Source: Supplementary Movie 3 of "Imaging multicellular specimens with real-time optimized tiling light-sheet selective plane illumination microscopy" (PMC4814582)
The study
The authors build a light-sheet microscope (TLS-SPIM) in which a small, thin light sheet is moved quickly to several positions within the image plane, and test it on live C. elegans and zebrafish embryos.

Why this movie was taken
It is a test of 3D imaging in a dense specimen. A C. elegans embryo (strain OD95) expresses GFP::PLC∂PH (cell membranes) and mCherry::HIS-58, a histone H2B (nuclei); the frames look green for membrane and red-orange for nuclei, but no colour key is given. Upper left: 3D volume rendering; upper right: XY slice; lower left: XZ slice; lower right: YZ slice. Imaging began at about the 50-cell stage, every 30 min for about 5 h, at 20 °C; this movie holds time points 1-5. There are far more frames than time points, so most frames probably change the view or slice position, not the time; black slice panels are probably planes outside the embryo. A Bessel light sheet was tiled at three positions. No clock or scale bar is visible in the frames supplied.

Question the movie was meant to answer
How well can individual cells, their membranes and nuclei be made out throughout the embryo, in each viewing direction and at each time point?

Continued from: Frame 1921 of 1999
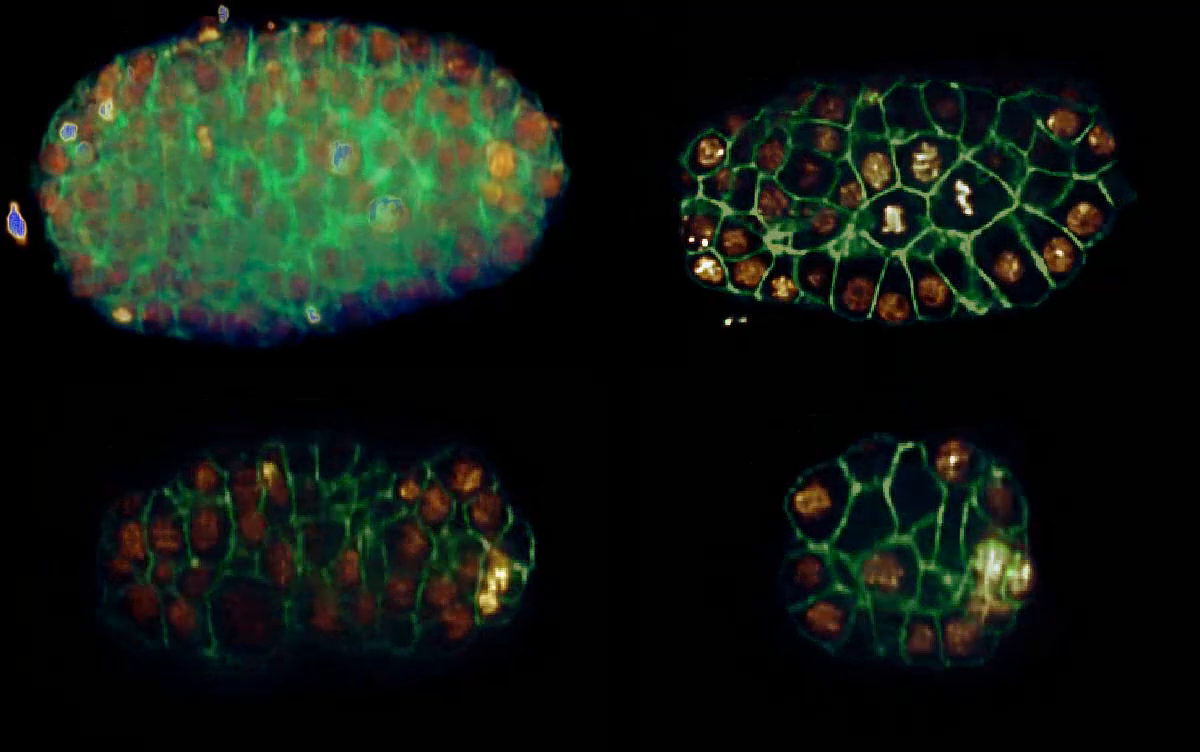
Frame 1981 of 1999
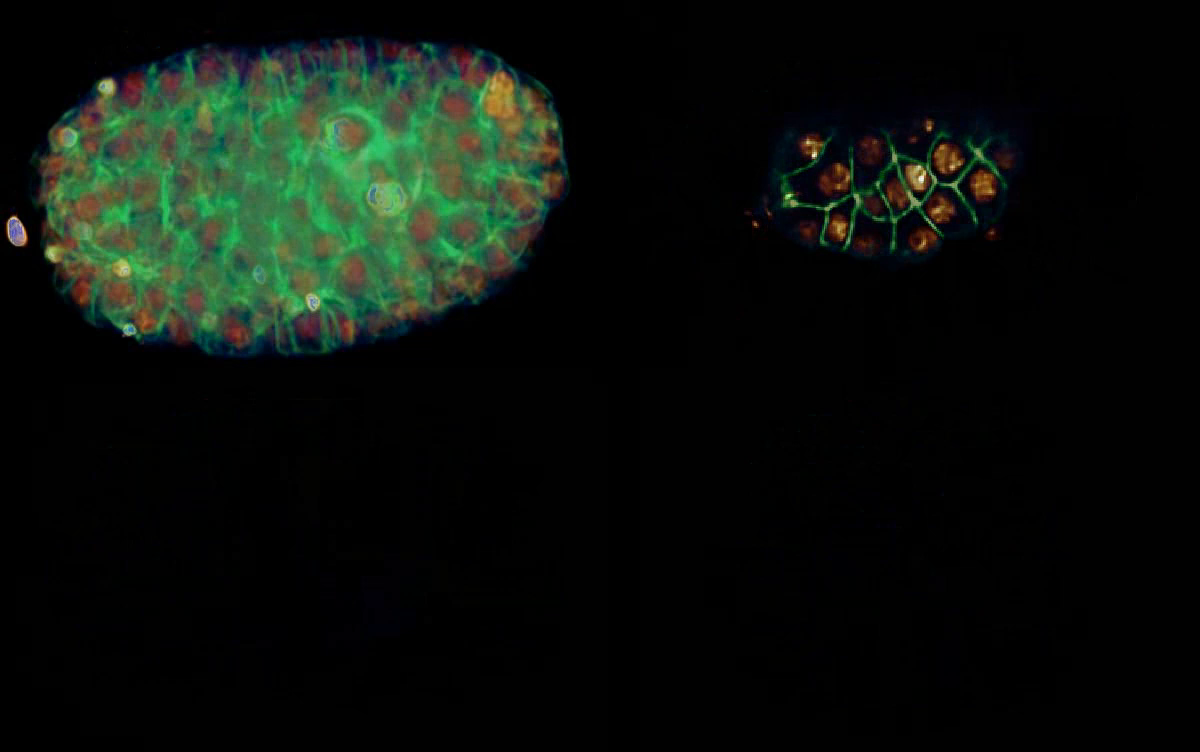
The embryo is still at its fifth time point. The mitosis in the four-cell group lies beneath a mostly interphase outer layer. One cell's chromatin there stays a narrow bar through another depth, as a metaphase plate would, while a neighbour's becomes irregular and cross-like. Nearer the surface, most nuclei are round and mottled, and some have dark centres, probably nucleoli, which contain little histone. Their cells meet in a tight polygonal sheet.

One small surface cell differs: over successive planes its dense histone nearly fills a small, round, strongly PLC∂PH-marked outline at the edge of the sheet, and both then disappear together. A dying cell fits better than mitosis, though rounded prophase is possible; a polar body kept inside the embryo this long would be unusual.

In the whole embryo, two bright nuclei toward the posterior now each sit inside a broad, strongly PLC∂PH-marked outline. They match the pair seen in the sections, which supports the Z2/Z3 reading over chance overlap of mitotic figures, though lineage remains untraced. The empty sections lie beyond the embryo, and no division or ingression was followed.

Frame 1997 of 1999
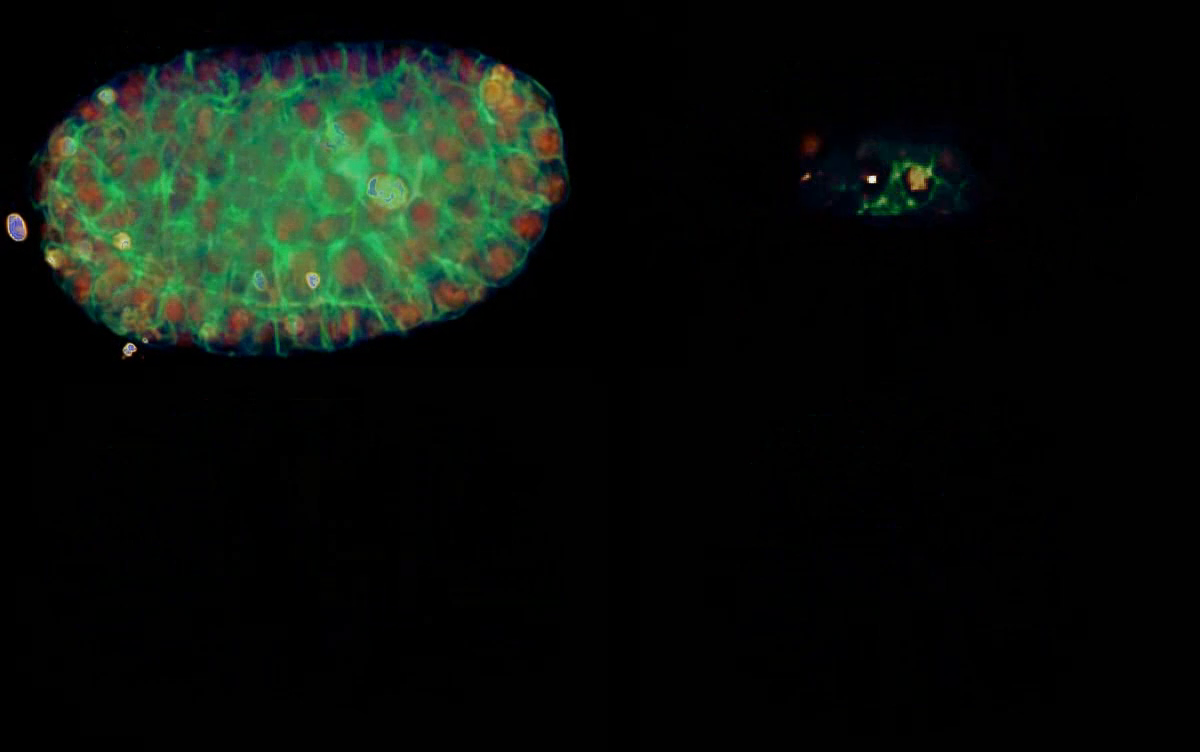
The embryo shows no new developmental step in this final view of what is probably its fifth time point: the last planes pass out through its surface, and no cell was seen to divide or move.

The small, round surface cell I flagged has already passed out of section. The last nucleus left belongs to another cell, inside the polygonal sheet, whose brighter, coarse chromatin stays nucleus-sized within a PLC∂PH outline to the outermost planes, so early prophase is plausible there. Beside it, a much smaller, intensely bright histone dot appears with no clear membrane of its own. A pyknotic fragment or extracellular debris is likelier there than a working nucleus.

In the whole embryo, the fragments by the anterior flank swing clear of all cell outlines as the view turns, again placing them outside the living tissue. Of the two bright posterior nuclei, one stays distinct while the other fades into overlying membrane signal. That is a limit of this view rather than a change in the cell, so the Z2/Z3 reading stands on the sections.

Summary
A C. elegans embryo subdivides a fixed volume into smaller cells, on lineage-specific schedules, while arranging them into an outer layer and a core. No clock is shown; abrupt changes of scene mark five time points, taken as 30 min apart. The first (frames 1 to 361) already held roughly 100 to 130 cells, more than the stated 50, with many outer anterior cells in metaphase or anaphase. By about 30 min (frame 521) most nuclei were interphase, but scattered cells were dividing, including a large posterior one (frame 749). Around 60 min (from frame 917), groups of outer neighbours were in mitosis together. Around 90 min (from frame 1305), mitosis included small anterior cells, three adjacent large core cells, and a large posterior cell in anaphase (between frames 1525 and 1593). By about 120 min (from frame 1689), the embryo held roughly 250 to 300 cells, with tall outer cells over larger, ordered core cells, while some subsurface groups still divided. Throughout, two deep posterior cells stayed two. Individual divisions and any inward movement fell between time points, so the sequence is reconstructed from snapshots.

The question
Largely answered for visibility. At all five time points, sections through the interior showed closed PLC∂PH outlines around single cells and usually separated their nuclei. Frames 749 and 1689 show this in all three directions, well enough to tell interphase from condensed chromatin. Frame 1173 even shows chromosome strands in XY. Following one cell through successive planes distinguished anaphase from prophase. Clarity was uneven: membranes in the XY planes near one face were only about half as bright as near the other, at every time point; obliquely cut borders thickened or blurred; and cross-sections looked coarser. In whole-embryo views, overlapping membranes hid core cells, especially late (frame 1997). Cell totals are estimates, least certain late, and resolution was not measured. This movie has no untiled control. A companion movie, Supplementary Movie 5, compares embryos in XZ: without tiling, interior membranes blur or fade, and with tiling they stay continuous.

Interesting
First, two adjacent deep posterior cells can be found at every time point (clearest at frame 993 and in the sections between frames 1381 and 1921). Their full-sized nuclei and membranes go from slightly to strongly brighter than their neighbours', and they do not divide. They are probably the germline sisters Z2 and Z3, which stay quiescent in the embryo (PMC9536838); confidence is fairly high. The extra signal could be new expression of pie-1-driven transgenes, since germline transcription starts at their birth (PMC11631511), or retained maternal product. A PGL-1 germ-granule marker with lineage tracing would test identity; photoconverting the reporter would separate new from old protein.

Second, intensely bright, small histone bodies appear inside the embryo (frames 993, 1689) and outside its anterior flank (from frame 1305), besides the likely polar body at the tip. The inner ones are probably dying cells, because the second polar body's histone signal normally disappears much earlier (PMC11581207); the outer ones could be debris or a displaced polar body. Confidence is moderate to low. Comparing ced-3 mutants and following polar bodies from fertilisation would separate these.

Third, large core cells formed facing rows beneath a straight-sided outer layer (frames 1689, 1761). This may be early gut organisation under epidermal precursors. Confidence is moderate for the arrangement but low for identity. ELT-2 and LIN-26 reporters, with PAR-6 imaging for polarity, would test it.

